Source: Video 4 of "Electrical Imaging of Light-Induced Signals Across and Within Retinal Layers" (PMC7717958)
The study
The authors lay 500 µm thick vertical slices of adult mouse retina, cut side down, on a high-density CMOS microelectrode array, project light through a mirror onto the photoreceptor layer, and map the local field potentials across the slice for different stimulus sizes, backgrounds and durations.

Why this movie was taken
It is the full-field condition in an untreated control slice (label: control-160 ms-full field). A 160 ms, 490 nm pulse covers 1,000 × 300 µm on an equally large dim background. This is a voltage map, not a light image: each square is one electrode (16 µm spacing, about 1 mm across). Red is positive extracellular voltage (read as hyperpolarization), blue is negative (depolarization); colour bar -0.17 to 0.12 mV. Slices can be curved, and part of the array is not covered by tissue. The printed clock runs from 0 to 800 ms, about 5 ms per frame; when the light comes on within it is not stated. Layers are not labelled.

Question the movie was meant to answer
When the whole slice is illuminated, where, when and with what polarity does the voltage change?

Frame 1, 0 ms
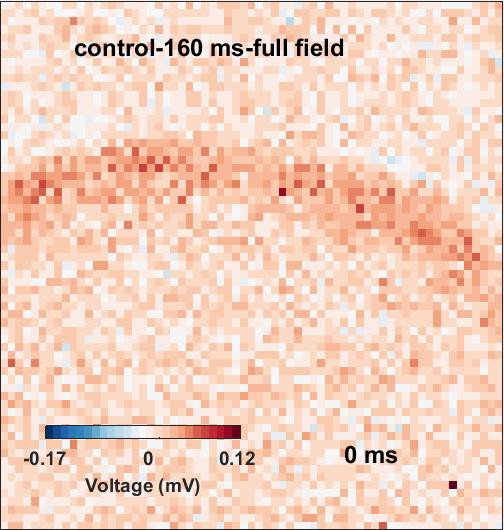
This is a vertical slice of mouse retina, cut so that its layers lie side by side on the electrodes. Rods and cones at the outer edge contact bipolar and horizontal cells, and bipolar cells pass the signal inward to amacrine and ganglion cells. In dim light, photoreceptors carry an inward current through cGMP-gated channels and release glutamate steadily. A 490 nm pulse, well absorbed by rods and M-opsin cones, should close those channels. The photoreceptors then hyperpolarize and release less glutamate, which depolarizes ON bipolar cells through mGluR6 and TRPM1 and hyperpolarizes OFF bipolar cells. The full-field pulse tests where these opposing currents appear when the whole slice is driven together.

For now the tissue shows no strong response. A curved band roughly 100–150 µm deep is weakly and patchily positive, about 0.02–0.03 mV, while the rest of the array sits close to zero, slightly below it on the convex flank. The band probably follows part of the retina, and photoreceptors may lie on its convex side, as in the eye, but one frame cannot settle that. Its positivity could be a baseline offset, residue from earlier stimulation or an early photoreceptor response, since light onset is unstated. Residue is the likeliest: companion control recordings of 160 ms local pulses start with similar positivity only around their spot, and one of a 10 ms pulse starts with none, although photoreceptors should respond to the start of either pulse. Isolated saturated electrodes are probably faulty channels.

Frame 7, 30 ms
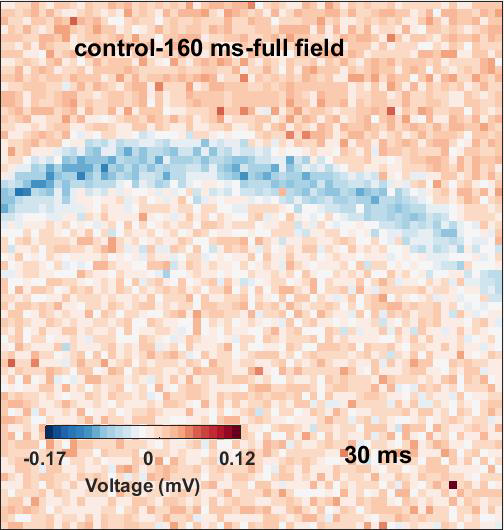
The band of retina has reversed its field, from positive to negative along the whole arc. Its positivity starts to fall by 10 ms, halves by 15 ms and is gone by 20 ms; the arc is about -0.03 mV at 25 ms and mostly -0.06 to -0.07 mV at 30 ms. This does not show whether the earlier positivity was itself a decaying signal, because a growing sink would also bury a fixed offset or a slow residue.

The arc flips almost together, crossing zero within about 5 ms from end to end, as expected if full-field light drives parallel vertical circuits at once, with no visible spread along a layer. Cation entry into ON bipolar cells through TRPM1 could produce this depolarizing sink after photoreceptors cut glutamate release. Photoreceptors or OFF bipolar cells depolarizing after earlier light could look similar, and unknown light onset leaves this open. The convex flank moved from slightly negative to slightly positive, by about 0.01 mV, as the band turned negative, while the concave side drifted the other way. These opposite shifts fit return current and its field; a shift in the array's reference alone would move both sides alike.

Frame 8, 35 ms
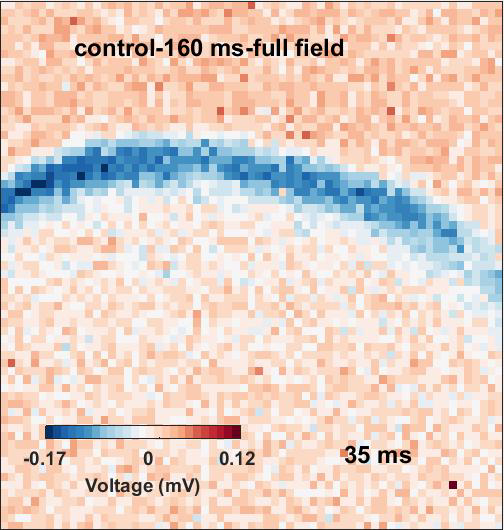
The retina is strengthening the same negative field along the whole arc. Typical electrodes go from several hundredths of a millivolt to about -0.1 mV in 5 ms, and a few near one end reach the limit of the scale. The strongest sites are largely those that led at 30 ms, so the response grows in place rather than travelling along the layer. Local tissue contact or cell density may set these differences.

So steep and synchronous a rise suggests many aligned cells depolarizing together. ON bipolar cells opening TRPM1 channels remain a good candidate, but voltage alone cannot exclude photoreceptors or OFF bipolar cells.

The field ends fairly abruptly on the convex side but fades gradually on the concave side, where a weak negative fringe has widened. That fringe could be passive spread through tissue or early inner-retinal recruitment. The convex flank's weak positivity keeps growing in step with the negative field, by another few thousandths of a millivolt, while the concave side turns slightly more negative, so part of the return current may leave on the convex side.

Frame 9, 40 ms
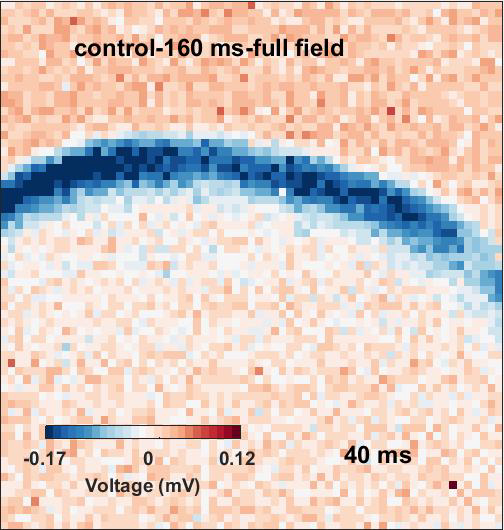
The retina is still deepening the same sink. Along one flank and part of the other, the core now lies at or beyond -0.17 mV, so the colour scale hides its true peak. Electrodes that are not saturated, near the crown and toward the weaker end, also grow more negative, so the depolarizing drive has not yet reversed anywhere along the arc.

The response gains strength far more than width. Its main field remains about 100 µm deep, only part of a mouse retina's usual thickness of roughly 200 µm, so the current probably centres on certain layers. The concave fringe deepens alongside the core, which favours passive spread over a separate inner-retinal response.

ON bipolar cells opening TRPM1 channels remain plausible, but their inward current should leave as a source elsewhere along the cell. No positive band has appeared on the concave side. The convex flank is still becoming more positive, now by nearly 0.01 mV, and may carry some of the return, but it is broad and weak. The rest may be masked by the sink, or photoreceptors may contribute to the signal.

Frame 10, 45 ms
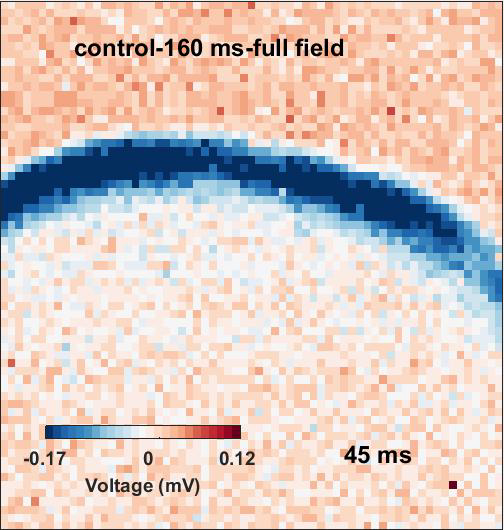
The retina is still driving inward current along the whole arc, and the sites that lagged are catching up. The crown and the less negative flank, patchy at 40 ms, now reach or exceed -0.17 mV in a nearly continuous core about 40–70 µm deep. The far end is weaker but also deepening. This supports one shared response that differs in local strength, rather than a wave travelling along a layer.

The core looks thicker mainly because more electrodes have passed the scale limit. The convex border has barely moved, and the concave fringe deepens slightly, so recruitment of another layer is not evident.

About 20 ms of growth suits a synchronous synaptic drive, with ON bipolar cells opening TRPM1 channels still the leading guess. Müller cells responding to accumulated potassium would probably act more slowly, though they could contribute. No narrow positive band has emerged beside the sink, only the broad convex positivity, which is still creeping up, and clipping hides whether the core's rise is slowing.

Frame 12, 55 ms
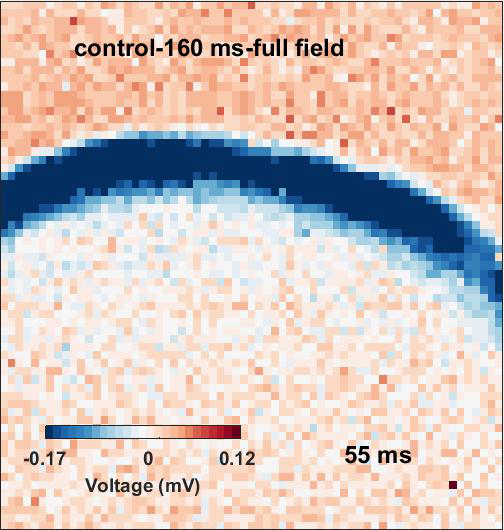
The retina keeps its inward current growing, but the rise now seems to be slowing. The weaker end, still mostly within the scale, gives the best measure: it deepened by about 0.025 mV every 5 ms between 30 and 40 ms, but gains only about 0.01 mV in the last 5 ms, reaching roughly -0.12 to -0.16 mV. If ON bipolar cells are the source, their TRPM1 current may be levelling off as glutamate falls toward a floor, or as depolarization reduces the driving force. Amacrine feedback could also contribute, but these frames cannot separate them.

The clipped core is now continuous and about 80 µm deep, having filled in on both sides, mostly by 50 ms. The outer borders stay nearly fixed, so the same cells are probably driving harder rather than a new layer joining. The inner side still shows no separate positive band, and the broad positivity on the convex flank, about 0.01 mV, is also rising more slowly, as expected if it belongs to the same current. No sign of a reversal has appeared.

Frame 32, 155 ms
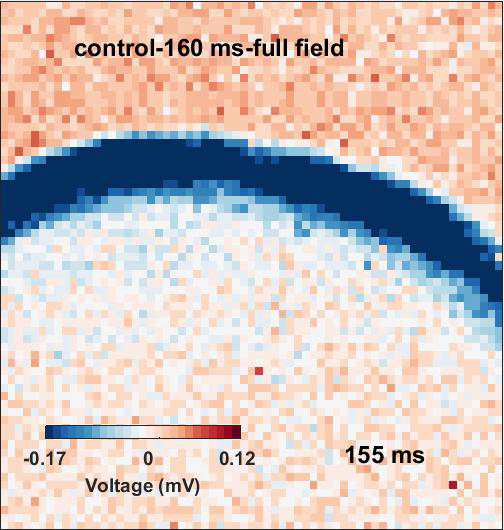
The retina now holds its inward current instead of reversing it, turning a fast rise into a sustained response. The weaker end catches up first, mostly reaching the -0.17 mV limit by about 90 ms. From about 105 ms the arc barely changes, although clipping would hide a slow rise or sag in the core.

Some 130 ms of negative field argues against a brief transient. It fits photoreceptors keeping glutamate release low and ON bipolar cells keeping TRPM1 channels open, perhaps while the 160 ms pulse is still on. Müller cells taking up potassium now have enough time to contribute too, but these frames cannot separate the two.

The clipped core gains roughly one electrode in depth, mostly on its concave side, and a faint negative haze spreads further inward beneath one flank. The convex border stays put. Inner-retinal depolarization or passive spread could explain this haze, and there is still no distinct positive band on that side to locate the return current.

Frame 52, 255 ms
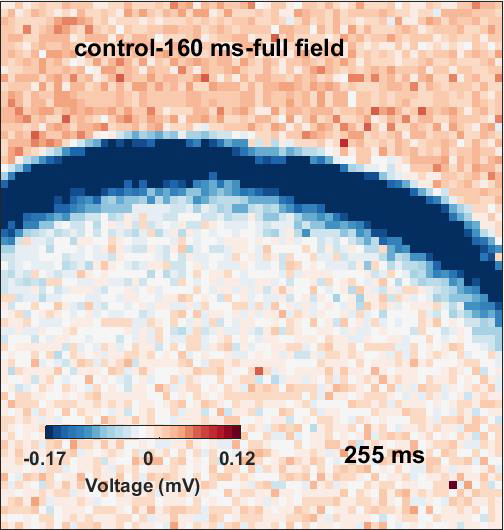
The retina keeps its inward current going along the whole arc but passes its greatest extent and begins to lose a little strength at the edges. The clipped core holds until about 190 ms, then thins on one flank and at the crown by up to an electrode, mostly on its inner side, and parts of its outer rim fall back within the scale. The change is gradual, with no reversal or sharp step, though clipping would hide a sag or brief OFF signal in the core.

If this pulse triggered the sink seen by 25 ms, the light must have ended by about 185 ms. The decline therefore starts near the latest possible end of the light, and the depolarization outlasts it by at least 70 ms. Rod phototransduction shuts off slowly; lingering rod hyperpolarization could keep glutamate low and hold TRPM1 channels open in ON bipolar cells. Potassium-driven Müller currents could also prolong it.

The weaker end has not clearly shrunk, and its inner fringe stays near -0.1 mV, so decline is uneven. The inward haze changes little, leaving its origin unresolved.

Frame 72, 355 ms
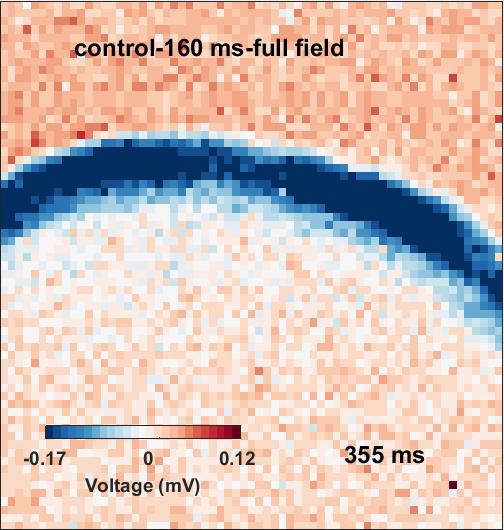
The retina is now clearly losing inward current, but slowly and without reversing. Electrodes beside the crown drop just below the clipping limit from about 270-305 ms, and by 355 ms they break up the once solid core. At the far end, the outer rim retreats and the core narrows to a few electrodes, some recovering to roughly -0.12 mV. Both regions were late to reach the limit, so they probably have smaller responses that emerge from clipping first, rather than a decay travelling along the layer.

On the earlier timing assumption, the sink outlasts the light by at least 170 ms. In other work, mouse rods recover from saturating flashes with a dominant time constant near 0.17-0.2 s at body temperature and about 0.38 s at 25 °C (PMC2946398), so slowly returning glutamate could be closing TRPM1 channels. Slow potassium clearance by Müller cells could look similar.

The inward haze looks fainter, but both flanks drift positive by about 0.01 mV, and that common shift accounts for essentially all of its change. The same drift explains about half of the loss at readable electrodes in the arc; the rest is real weakening. The fringe beside the core persists, still favouring spread from the main sink.

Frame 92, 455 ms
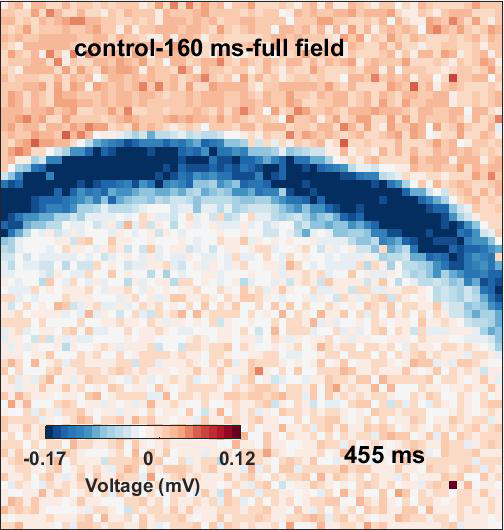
The retina is still losing inward current along the arc, and the decline now reaches the middle of the sink. At the crown, the clipped core breaks into patches, with much of it around -0.12 to -0.16 mV. The far end falls mostly to roughly -0.11 to -0.16 mV, least negative at its tip, and from about 440 ms scattered electrodes inside the adjoining flank also drop below the limit. That flank was therefore probably not far beyond -0.17 mV. The borders barely move, so the same current is weakening in place.

The surrounding field drifts slightly negative, back toward zero on the convex side, so a positive reference shift cannot explain this loss. The faint inward haze partly returns with that drift, which supports reading its earlier fading as largely a reference effect.

On the earlier timing assumption, the sink outlasts the light by at least 270 ms. With no abrupt OFF step visible, slow rod recovery gradually restoring glutamate and closing TRPM1 channels remains plausible, as does slow potassium clearance by Müller cells.

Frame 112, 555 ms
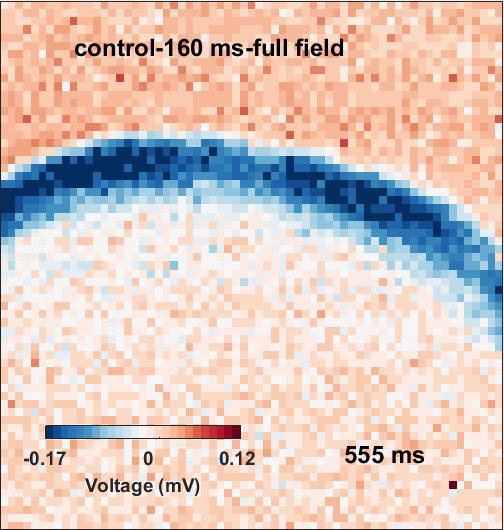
The retina keeps winding down its inward current along the whole arc, still without reversing. Clipped sites become scattered through both flanks, including the flank that had stayed most solid, while much of the crown now lies near -0.10 to -0.14 mV and the far end mostly near -0.10 to -0.14 mV. The loss is uneven in time: most of it comes before about 525 ms, quickest near 495-515 ms, and then nearly pauses. The surrounding field shifts positive by about 0.005 mV during the quick phase, which exaggerates it but explains less than half of the interval's loss, so this is not clear evidence of an OFF step.

On the flank next to the far end, the core looks eroded from its concave side, where it had also been last to fill. Electrodes on both sides of that core lose about the same, roughly 0.014 mV, so the weaker edge is probably just dropping below the limit first, rather than a separate inner component decaying faster.

On the earlier timing assumption, the sink outlasts the light by at least 370 ms. So slow a decline fits rods gradually restoring glutamate and ON bipolar cells closing TRPM1 channels, but slow potassium clearance by Müller cells remains equally possible. The outer borders scarcely move, so the current fades in place.

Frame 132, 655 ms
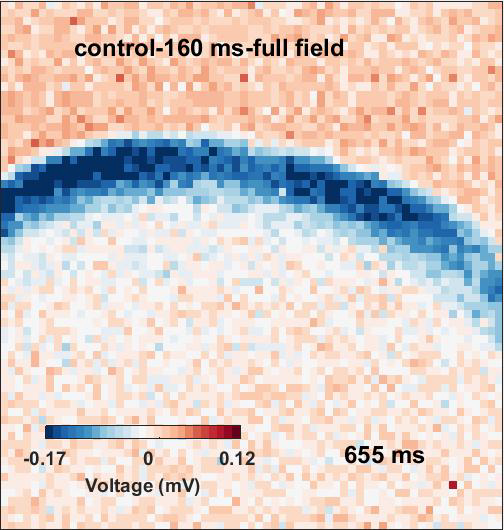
The retina is still letting its inward current fade, but the loss is now slow and uneven. The far end and adjoining flank carry most of it: clipped sites there retreat along the flank, and much of the far end falls to roughly -0.07 to -0.12 mV. The opposite flank stays largely clipped and the crown barely changes, so I can no longer say the whole arc is visibly winding down.

The surrounding field drifts slightly negative, which may hide some recovery in those steadier regions. It cannot explain the far-end loss, because it pushes the other way.

On the earlier timing assumption, the sink outlasts the light by at least 470 ms. If rods drive it, those in the stronger regions may still be holding glutamate low, keeping TRPM1 channels open in ON bipolar cells. Such persistence also fits slow potassium clearance by Müller cells. The borders hold and no reversal appears, so no separate OFF response has emerged.

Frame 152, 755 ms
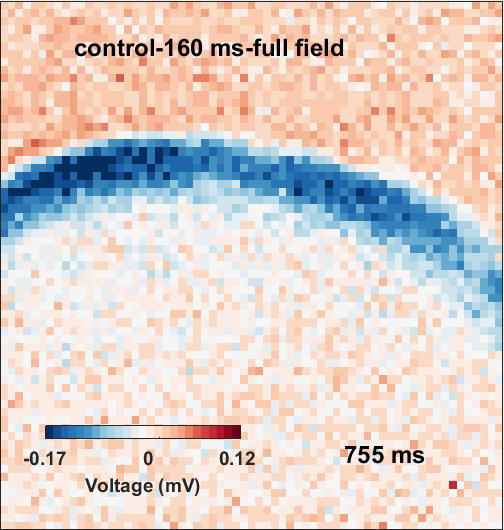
The retina is losing inward current along the whole arc again, now including the flank that stayed clipped at 655 ms. The flank next to the far end loses about half of its remaining clipped sites between 665 and 690 ms and the rest by about 750 ms, settling mostly near -0.11 to -0.14 mV. The opposite flank breaks up later, from about 710 ms, and the crown weakens too. The surrounding field dips negative by about 0.005 mV near 710 ms and then recovers, so it may sharpen the late loss but is too small to explain it.

The persistence I noted in the stronger flank was therefore probably a larger response still hidden by clipping, rather than rods there behaving differently. The sink keeps its position and shows no reversal, consistent with one shared generator fading in place.

On the earlier timing assumption, substantial current outlasts the light by at least 570 ms. Slow rod recovery, with glutamate gradually closing TRPM1 channels in ON bipolar cells, could explain it, but so long a tail makes a contribution from Müller-cell potassium clearance more likely. The voltage map alone cannot separate them.

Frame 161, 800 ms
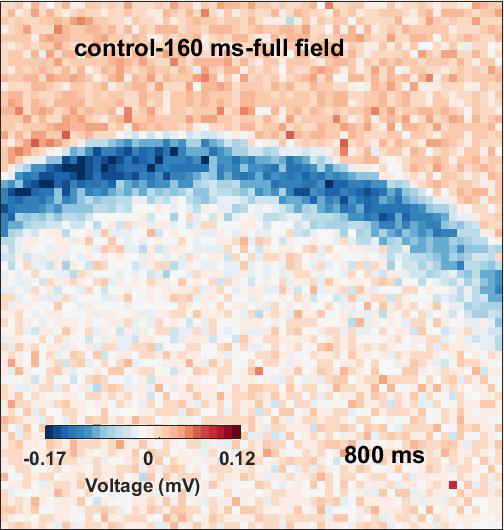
The retina is still losing inward current as the movie ends, by a similar small amount along the whole arc. The flank with the largest response changes most to the eye, because its clipped core breaks up between about 755 and 785 ms, leaving isolated sites at the limit by 800 ms and most of that flank near -0.12 to -0.15 mV. Readable electrodes there, at the crown, in the opposite flank and at the far end all weaken by only about 0.006-0.01 mV, and the surrounding field stays steady. This supports a strong response emerging from clipping last, not a decline confined to one flank.

On the earlier timing assumption, the sink outlasts the light by at least 615 ms. No clear OFF step or late reversal appears, so one slow generator fading in place remains the simplest reading. Rods slowly restoring glutamate to ON bipolar cells could drive it, with Müller-cell potassium currents prolonging it.

Full-field light thus probably evokes one nearly synchronous sink along the arc, rising over tens of milliseconds and still not recovered here. Without layer markers or a drug that blocks mGluR6, its cellular source remains unproven.

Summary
Rods and cones close their cGMP-gated channels in light and release less glutamate, which depolarizes ON bipolar cells through mGluR6 and TRPM1. Cells aligned across the retina add their currents, so a full-field pulse can raise a field large enough for electrodes to record.

Here the retina begins with a weak positive band that fades by 20 ms, then becomes a negative sink along the whole arc by 25 ms. The sink reaches the -0.17 mV limit in many places by 40 ms and nearly everywhere by about 90 ms. It holds to about 190 ms, thins slightly by 255 ms, then fades unevenly in place. At 800 ms the stronger flank still lies mostly near -0.12 to -0.15 mV, with the far end weaker. If light began by 25 ms, the sink outlasts it by at least 615 ms. ON bipolar cells held depolarized by slowly recovering rods are the leading guess, perhaps with Müller-cell potassium currents.

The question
The movie answers it partly. Where: the response fills one curved band about 100 µm deep, with a nearly fixed outer border and a weak fringe on the concave side. When: voltage falls through zero almost together along the arc at about 16-21 ms on the clock, is clipped widely by 40 ms and remains negative at 800 ms. Polarity: weakly positive at 0 ms, then negative, read as depolarization, with no later reversal; the convex flank turns weakly positive as the band turns negative. The frames at 0, 40, 255, 555 and 800 ms show this sequence. Unstated light onset leaves true latency unknown, clipping hides the peak, and unlabelled layers leave the cells unidentified.

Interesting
First, the early positivity occupies nearly the same band as the sink. Residue from an earlier pulse is more likely than photoreceptors hyperpolarizing (moderate confidence): the companion 160 ms local-pulse controls start positive only around their spot, and the 10 ms one does not start positive. Slow rebound in the tissue or in the amplifier's filter could leave it. Recording before a marked light onset and lengthening the gap between pulses would test this; blocking mGluR6 signalling with L-AP4 would show whether a photoreceptor signal remains.

Second, the sink far outlasts the pulse. The persistence is clear given the timing assumption; its cause is uncertain. In other work, barium removed the slow tail of the cat ON-bipolar field, suggesting Müller cells, while a mouse model found the Müller contribution to the b-wave too small to matter (reviewed in PMC10351385). Dimmer and shorter flashes, or retinas lacking rod transducin, would test rod recovery, and barium would test Müller-cell potassium currents.

Third, no narrow positive band balances the sink, but the two sides move in opposite directions. The convex flank goes from about -0.007 to +0.014 mV as the sink rises and falls to about +0.006 mV by the end, while the concave side turns negative. A reference shift alone cannot do this, so a broad return current or its field is likely (moderate confidence), with small common drifts on top. The inner side may carry spread-out current or a broad inner-retinal response. Current source density analysis on unclipped data, with layers stained afterwards, could locate the source.

